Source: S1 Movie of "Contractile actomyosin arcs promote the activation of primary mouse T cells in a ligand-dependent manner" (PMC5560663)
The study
The authors activate primary mouse CD8+ T cells from OT1 transgenic mice, which all carry the same T cell receptor, with a strong (OVA) or a weak (G4) peptide ligand. They use super-resolution imaging to ask how ligand strength and myosin 2 relate to the actin cytoskeleton at the immunological synapse, the T cell's contact face, and to receptor signalling.

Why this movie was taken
It is the live-cell view of the strong-ligand condition; a companion movie shows the weak ligand. One OT1 T cell sits on glass coated with OVA:H-2Kb and the co-stimulatory protein CD80, with no inhibitor mentioned. It expresses GFP-F-Tractin, a reporter for F-actin (shown red), and Halo-tagged myosin 2A labelled with a Halo dye (shown green). Imaging is TIRF-SIM, which shows the region close to the glass. Left panel: merge; middle and right, in grey, appear to be F-actin and myosin 2A alone (unlabelled). 20 frames per min for 3 min; clock in min:s. No scale bar is visible.

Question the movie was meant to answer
How are F-actin and myosin 2A arranged across the contact face of a T cell on the strong ligand, and how do they change over time?

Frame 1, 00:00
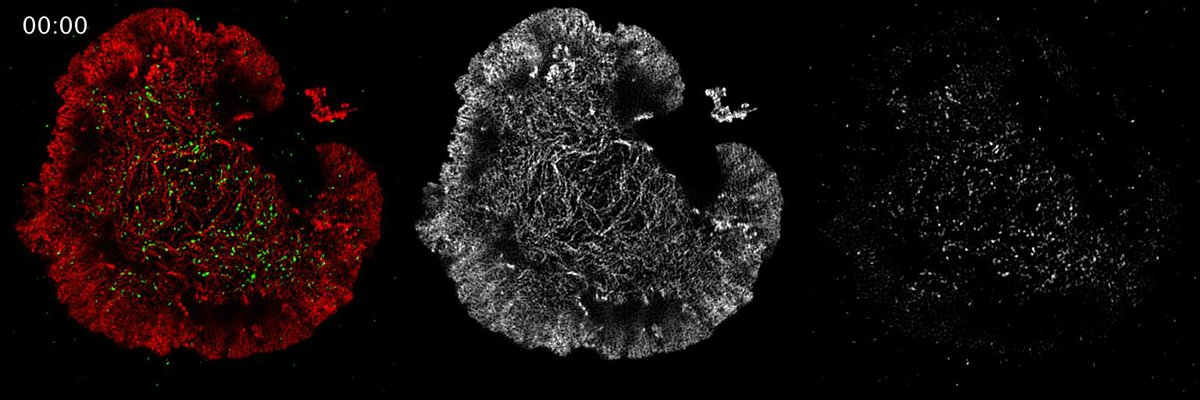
The OT1 T cell is holding a synapse against glass that imitates an antigen-presenting cell: OVA:H-2Kb engages its T cell receptors and CD80 engages CD28. In other T cell work, receptor signalling drives Arp2/3-dependent branched actin growth at the rim, and that network flows inward; formin-built filaments behind it form arcs that sweep toward the centre as myosin 2 slides them past each other (PMC6624021). Flow and contraction help carry receptor clusters inward and sustain signalling. The movie asks how the two proteins are organised when the ligand is strong.

The cell is already widely spread. A broad band of dense, fine-textured F-actin, probably lamellipodial, follows most of its scalloped edge, while longer, curved filaments or bundles criss-cross the interior. Myosin 2A lies mainly among these inner filaments as discrete puncta, probably small filaments or clusters, and is sparse in the rim, so the protrusive and contractile zones are already separate. Many inner bundles already curve around the centre, as loose, broken arcs rather than complete rings, and no actin-free centre is evident.

On one side the contact is interrupted by a deep notch, with an isolated F-actin patch across its mouth. The membrane there may be unattached or lifted beyond TIRF reach, with the patch a separate foothold. One frame cannot reveal flow or contraction.

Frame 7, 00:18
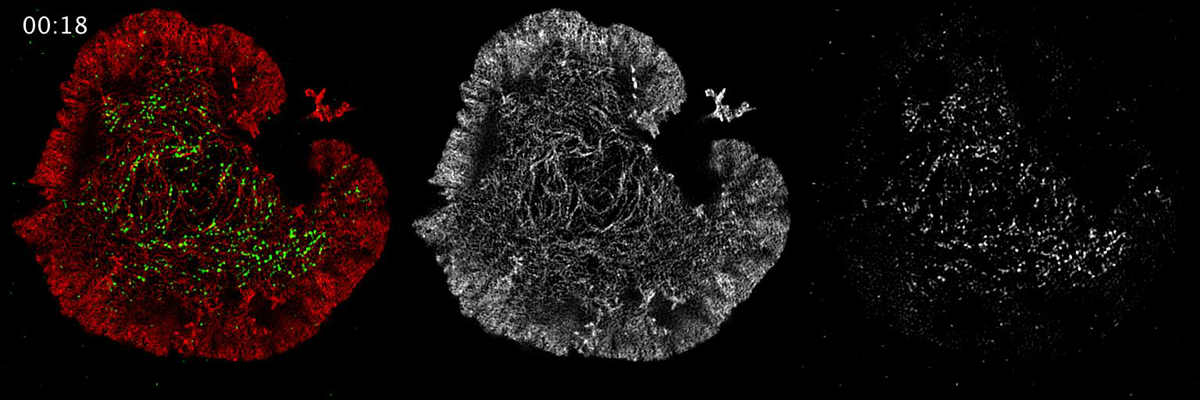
The T cell is drawing its actin network inward from the whole rim while it strengthens the contractile part of its synapse. Rim F-actin streams centripetally at about half a contact radius per minute and slows three- to four-fold where the inner network begins, as expected if polymerisation at the membrane pushes the network back and the inner actin resists. The contact still spreads by about 4%, so edge growth outpaces this retrograde flow.

Myosin 2A puncta become brighter, drift inward with the inner actin and line up in curved rows, most clearly toward the lobe below the notch, while the outer rim stays poor in myosin. Inner F-actin dims slightly, so this probably reflects myosin 2A filaments assembling or stacking on existing actin rather than a focus change. The bundles rearrange over seconds, and the arcs around the centre remain loose and broken. Myosin tension could organise them, but these frames do not establish cause.

At the notch's upper lip, a thin F-actin bar becomes a fan of dense actin by 00:09, then merges with the neighbouring lobe, probably a local burst of branched polymerisation. Bright actin clumps behind the upper rim disperse while new ones appear on the opposite side, so actin assembly is local and short-lived.

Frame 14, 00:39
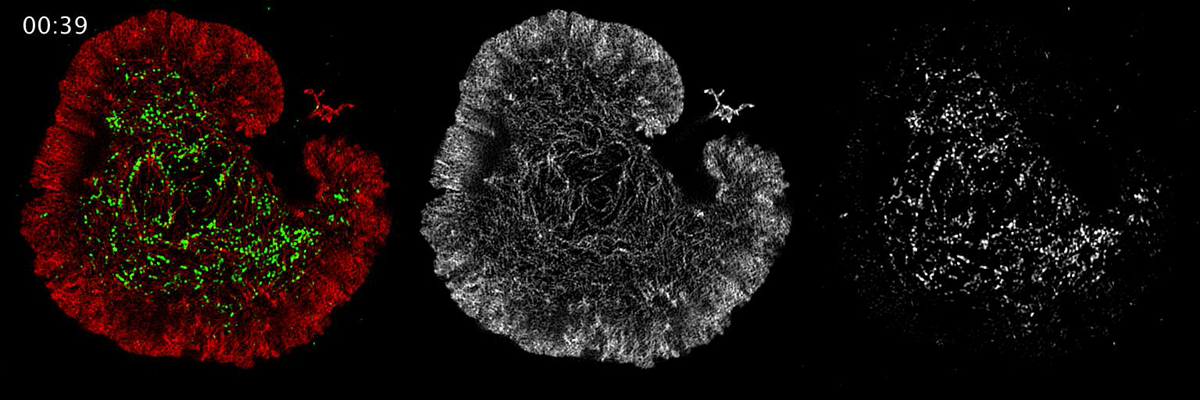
The T cell is extending its contractile zone through most of the inner synapse while the network keeps flowing inward. Myosin 2A puncta increase in number and brightness fairly steadily over these 21 s, spreading from the dense group below the notch toward the opposite flank and the upper lobe. Many first appear near the inner border of the rim and are then carried toward the centre: about nine in ten of the puncta that can be followed at the edge of the myosin zone move inward, and they slow as they go. This fits filaments assembling where rim actin gives way to arcs, then moving with the actin. They slow well short of the middle, so there is no collapse into the centre. Inner F-actin does not brighten, so focus alone is a less likely explanation.

The rim becomes more even. Along the lower edge, gaps beside the F-actin clumps fill with fine-textured actin by about 00:33, and the largest clump drifts inward as it fades, so it is both carried by the flow and dismantled. A pointed protrusion on the far flank rounds off. The patch across the notch loses F-actin, but a very faint strand now trails from it toward the upper lip, so it probably belongs to a thin tether held mostly above the glass. The notch stays open, so this synapse remains asymmetric.

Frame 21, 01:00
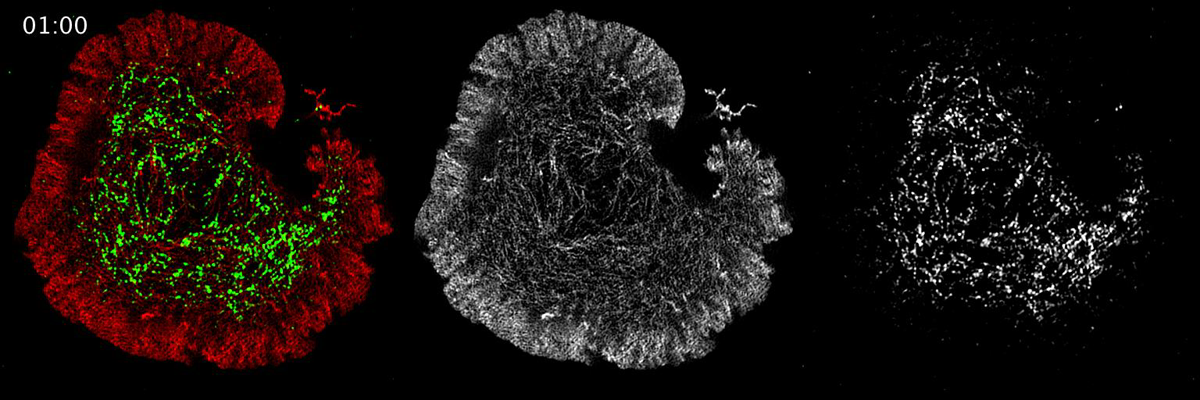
The T cell is extending its contractile network into the lobe below the notch. At 00:39 myosin 2A occupies mainly the lobe's base. By 00:54 its puncta form a strand toward the tip along the notch-facing side, and by 01:00 they are more numerous there. The zone grows outward while its individual puncta move the other way: nearly all that can be followed in the lobe drift inward. New filaments therefore probably assemble at the outer border faster than the flow carries existing ones away. On the notch-facing side, dense F-actin breaks into ragged fingers while the outer band persists, perhaps as lamellipodial actin is dismantled or reorganised, although membrane lifting could also contribute. Small F-actin extensions appear at the tip, but do not reach the patch.

Elsewhere, myosin 2A keeps accumulating and fills in nearer the base of the lower rim, so the boundary between contractile and protrusive zones sharpens. The long F-actin bundles around the sparse centre give way to shorter, finer filaments, but these still run mainly around the centre, and nearer the rim more of them take that orientation. Individual bundles are short-lived; the circular arrangement is not. The opposite edge advances slightly, so stronger myosin enrichment is not accompanied by overall shrinkage of the contact.

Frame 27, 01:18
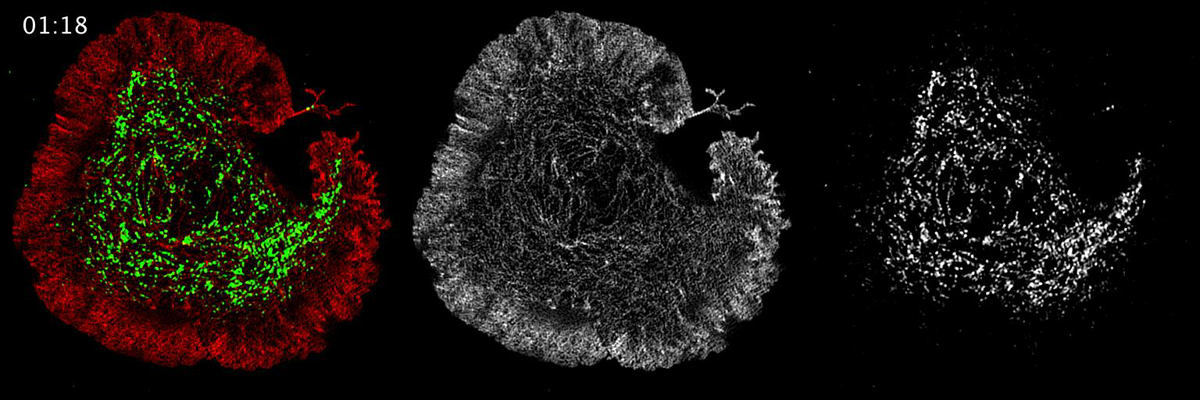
The T cell is bringing its side tether down onto the glass. A faint F-actin strand runs from the patch toward the notch's upper lip, strengthens from the patch end by 01:09, and becomes a dense, continuous bar by 01:12 that persists to 01:18, while the lip itself advances and rounds. Because a faint trace already lay along this path, the link is probably an existing membrane tether settling into TIRF range, perhaps thickened by new actin. A short row of myosin 2A puncta sits on the patch and moves toward the cell along the tether, which also favours a standing connection. Behind the lip's edge, F-actin thins into a sparse pocket, perhaps through local disassembly or membrane lifting.

In the lobe below the notch, scattered myosin 2A puncta join into a denser, nearly continuous curved strand along its axis. This probably reflects filaments being recruited and aligned on shared actin bundles. The ragged F-actin fingers there partly fill in, so their breakup was reversible. The rim elsewhere stays wide and myosin-poor, and its lower and far-flank edges advance. The contact gains about 4-5% in these 18 s, so membrane protrusion is outrunning the inward flow even as myosin 2A accumulates.

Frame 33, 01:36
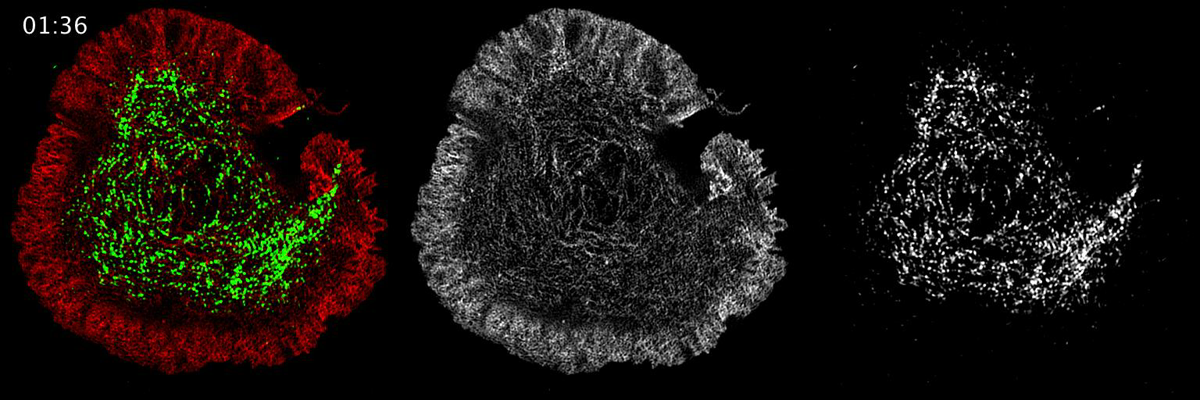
The T cell is drawing its side tether back while the upper lip advances over it. A short row of myosin 2A puncta on the tether moves steadily toward the cell and keeps its spacing, its side branch fades to a remnant by 01:36, and its outer strand thins. Because the puncta do not close up on each other, they are probably being carried by rearward actin flow or shortening nearer the base rather than contracting the stretch between them.

Across the notch the lobe shifts inward. F-actin spreads into the notch, filling out the ragged tip, and a dense clump condenses along the notch-facing edge, probably through renewed branched assembly, while the lobe's outer tip draws back slightly. The lobe's myosin 2A strand becomes narrower and its end retreats toward the cell body, in line with the inward flow seen all round the synapse.

Near the centre, F-actin opens a small, clearly depleted oval bordered by curved bundles, and myosin 2A puncta line up around the central region. Myosin 2A is still accumulating, but more slowly: its signal gains about a tenth here, against nearly a third in each of the intervals ending at 00:39 and 01:00. The contact does not shrink.

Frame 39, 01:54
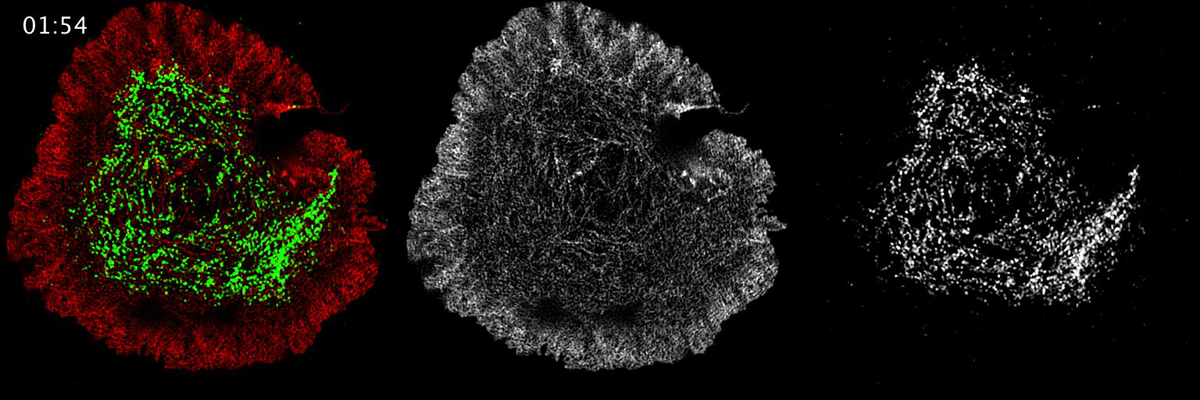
The T cell is narrowing its notch by protrusion. The lobe's lamella spreads toward the cell body and upper lip as fine-textured F-actin, slowly at first and more obviously from 01:45, leaving a smaller dark pocket by 01:54. The dense clump on its old edge breaks into a few bright foci that end up behind the advancing front, probably as the network there is remodelled while new branched actin assembles ahead. Myosin 2A does not enter this new lamella. Its strand becomes more compact and creeps only slightly inward, so local gap closure probably relies on polymerisation rather than purse-string contraction.

The tether shortens little further and its puncta slow, while F-actin thickens into a wedge at its base. The upper and far edges advance slightly as the lower rim and the lobe's outer edge draw back, so the contact's spreading pauses in a balance of local gains and losses. F-actin-poor patches open between the myosin zone and the lower rim, perhaps through disassembly or membrane lifting. The central oval becomes less distinct as fine filaments cross it, so that clearing was transient. Curved filaments and myosin 2A still surround the centre, and the inner network's inward flow is slower than at the start.

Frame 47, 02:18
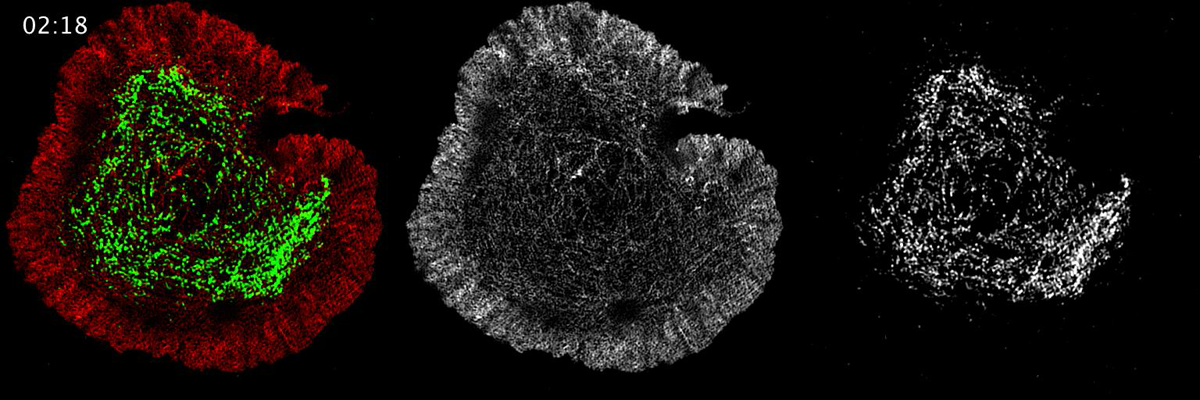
The T cell is consolidating its lamellipodium into a smoother, more continuous rim. Along the outer edge of the lobe, clefts on either side of the pointed protrusion fill with fine-textured F-actin, gradually at first and almost completely by 02:15, so the point is absorbed mainly by its neighbours advancing, while the point itself draws back slightly. This probably reflects branched polymerisation becoming more uniform along the membrane.

Behind that edge, the tip of the lobe's myosin 2A strand moves steadily inward, widening the myosin-poor band. Rearward flow therefore continues while the edge holds or advances: rim F-actin still streams inward all round, while the inner actin and its myosin 2A now move at well under half their early speed. A denser, more cross-linked network, or one gripping the immobile ligand through its receptors, could resist the flow more.

The lobe's bright F-actin foci fade. The tether's wedge thins and its myosin 2A puncta dim, suggesting local disassembly, although its fine outer strand persists. The notch pocket narrows further but remains an open slot. Under the lower rim, the F-actin-poor patches reduce to one discrete hole, showing that most such gaps refill. Myosin 2A still surrounds the centre without collapsing into it.

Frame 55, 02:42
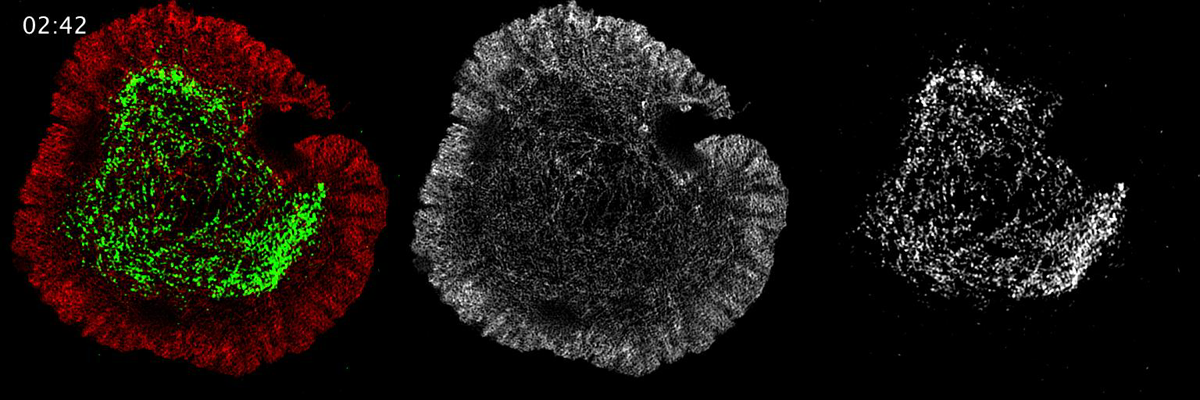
The T cell is reopening the base of its notch while the lobe's outer edge keeps advancing. From about 02:27, the F-actin between lobe and cell body thins, and the slot swells into a rounded pocket that is largest at 02:42. Part of the lamella that had grown into the notch is therefore lost, probably by disassembly or by membrane lifting beyond TIRF reach. No myosin 2A band lines the pocket, so a local purse-string is unlikely.

In the lobe, narrow radial clefts split the F-actin band into wedges from about 02:27 and persist, so the smooth rim I described was short-lived. The membrane edge still moves slightly outward, perhaps because neighbouring sectors polymerise unevenly or the membrane folds. The far flank retreats slightly, with no net contraction of the contact.

Myosin 2A holds steady both in the lobe's strand and around the centre, so its long accumulation has reached a plateau in which gain and loss of filaments roughly match. Its puncta still creep inward at the border of the rim, but those deeper in are almost still. The lower-rim hole refills as another opens nearby, confirming rapid local turnover.

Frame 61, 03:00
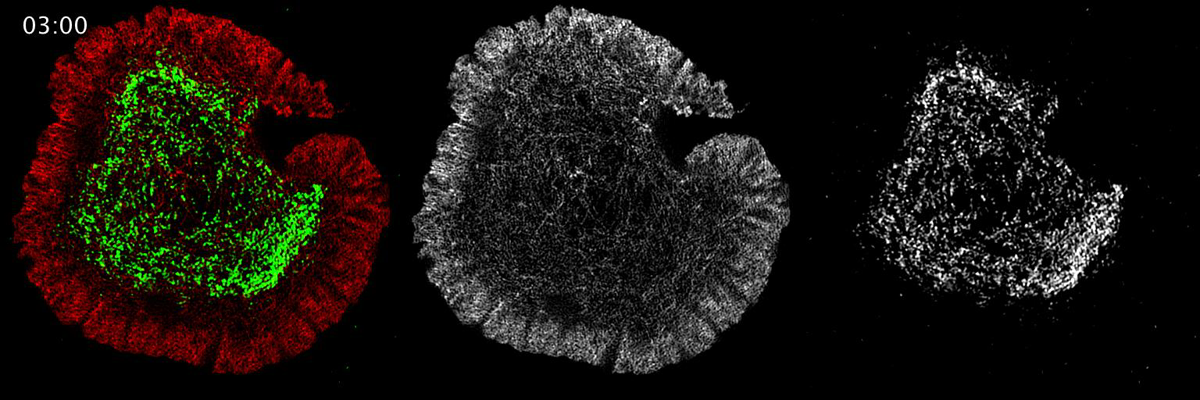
The T cell ends the movie in a dynamic balance, remodelling its rim without contracting its synapse. Radial clefts persist in the lobe and sharpen along the lower rim, dividing the F-actin band into wedges. This probably reflects uneven branched assembly or folding of the membrane. The lobe's shoulder creeps toward the cell body and rounds off while its outer edge holds; the top of the upper rim draws back slightly as the neighbouring upper far flank advances, so protrusion remains local. The notch pocket stays open, and the lower-rim gap persists faintly.

Rim F-actin still flows inward at about a third of a contact radius per minute, but in the inner network both actin and myosin 2A have slowed to a creep. Myosin 2A keeps its footprint around the sparse centre, and the tip of the lobe strand now barely moves. The strand loosens slightly into puncta, through filament turnover or bleaching.

Across the movie, this strong-ligand synapse keeps a fast-flowing, myosin-poor lamellipodium around a slower, myosin-rich inner network whose filaments run mainly around the centre. That arrangement outlasts its individual F-actin structures, which the flow continually replaces. The movie alone does not show how myosin force affects signalling.

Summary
The OT1 T cell holds a widely spread synapse on OVA:H-2Kb and CD80, built from two actin zones. The rim is a dense, fine-textured, probably Arp2/3-branched lamellipodium. The interior carries longer filaments curving loosely around the centre and myosin 2A puncta, probably bipolar filaments. F-actin flows inward all round, fast in the rim (about half a contact radius per minute early, a third late) and several-fold slower inside. Myosin 2A signal rises nearly three-fold, fastest before about 01:00, slowing by 01:36 and flat after about 02:15. Its puncta mostly appear near the rim's inner border, drift inward with the actin and slow before the centre, giving curved rows and a dense strand in the lobe below the notch. Long inner bundles give way to finer filaments that keep a circular arrangement. The rim fills gaps and opens new ones within seconds; radial clefts persist from about 02:27. A side patch, faintly tethered early, is visibly linked by 01:12, then thins. The notch narrows until about 02:24, then reopens at its base. The contact gains about 15% by 01:36, then stays nearly constant, so protrusion first exceeds and then balances inward flow and retraction.

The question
On the strong ligand, F-actin forms a broad outer band and a finer inner network, and myosin 2A occupies that inner network while remaining sparse in the rim (all frames, sharpest at 01:36–03:00). Inner F-actin and myosin 2A both run preferentially around the centre throughout, as broken, lopsided arcs rather than a clean ring; the order of F-actin extends toward the rim by 02:18 and weakens a little by 03:00. Both proteins move centripetally, quickly at the edge and slowly inside, and the inner flow falls to about a third of its early speed. The movie answers arrangement and direction of motion clearly for this cell; without a scale bar, speeds are relative. The companion weak-ligand cell shows neither a distinct bright rim nor this circular order in its F-actin, but one cell each cannot establish an effect of ligand strength, and neither movie shows signalling or what myosin force does.

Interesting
1. Inner F-actin thins by over a third and its inward flow slows as myosin 2A accumulates (00:00 to 03:00). Rim F-actin keeps its brightness, so bleaching alone is unlikely. Myosin may break or cross-link bundles, or grip on the immobile ligand may grow; loss of membrane contact in the interior could also contribute. The thinning and slowing are clear, the cause uncertain. Inhibit myosin with a non-phototoxic blebbistatin derivative, compare mobile with fixed ligand, and repeat with another actin label.

2. Myosin 2A concentrates most in the lobe below the notch, first by adding puncta at its outer border while existing ones drift inward (00:39 to 01:00); the strand tip later retreats as the outer edge holds or advances (from 01:54). This could be early polarity, or local tension from contact shape. The asymmetry is clear, its meaning a guess. Image longer, and impose symmetric contacts with micropatterned ligand.

3. The notch edge extends into the gap without a myosin band, yet its base reopens (from about 02:27). Local polymerisation may compete with disassembly or membrane lifting. I am fairly sure of the reopening, not its mechanism. Add a membrane marker, and inhibit Arp2/3 or myosin acutely.

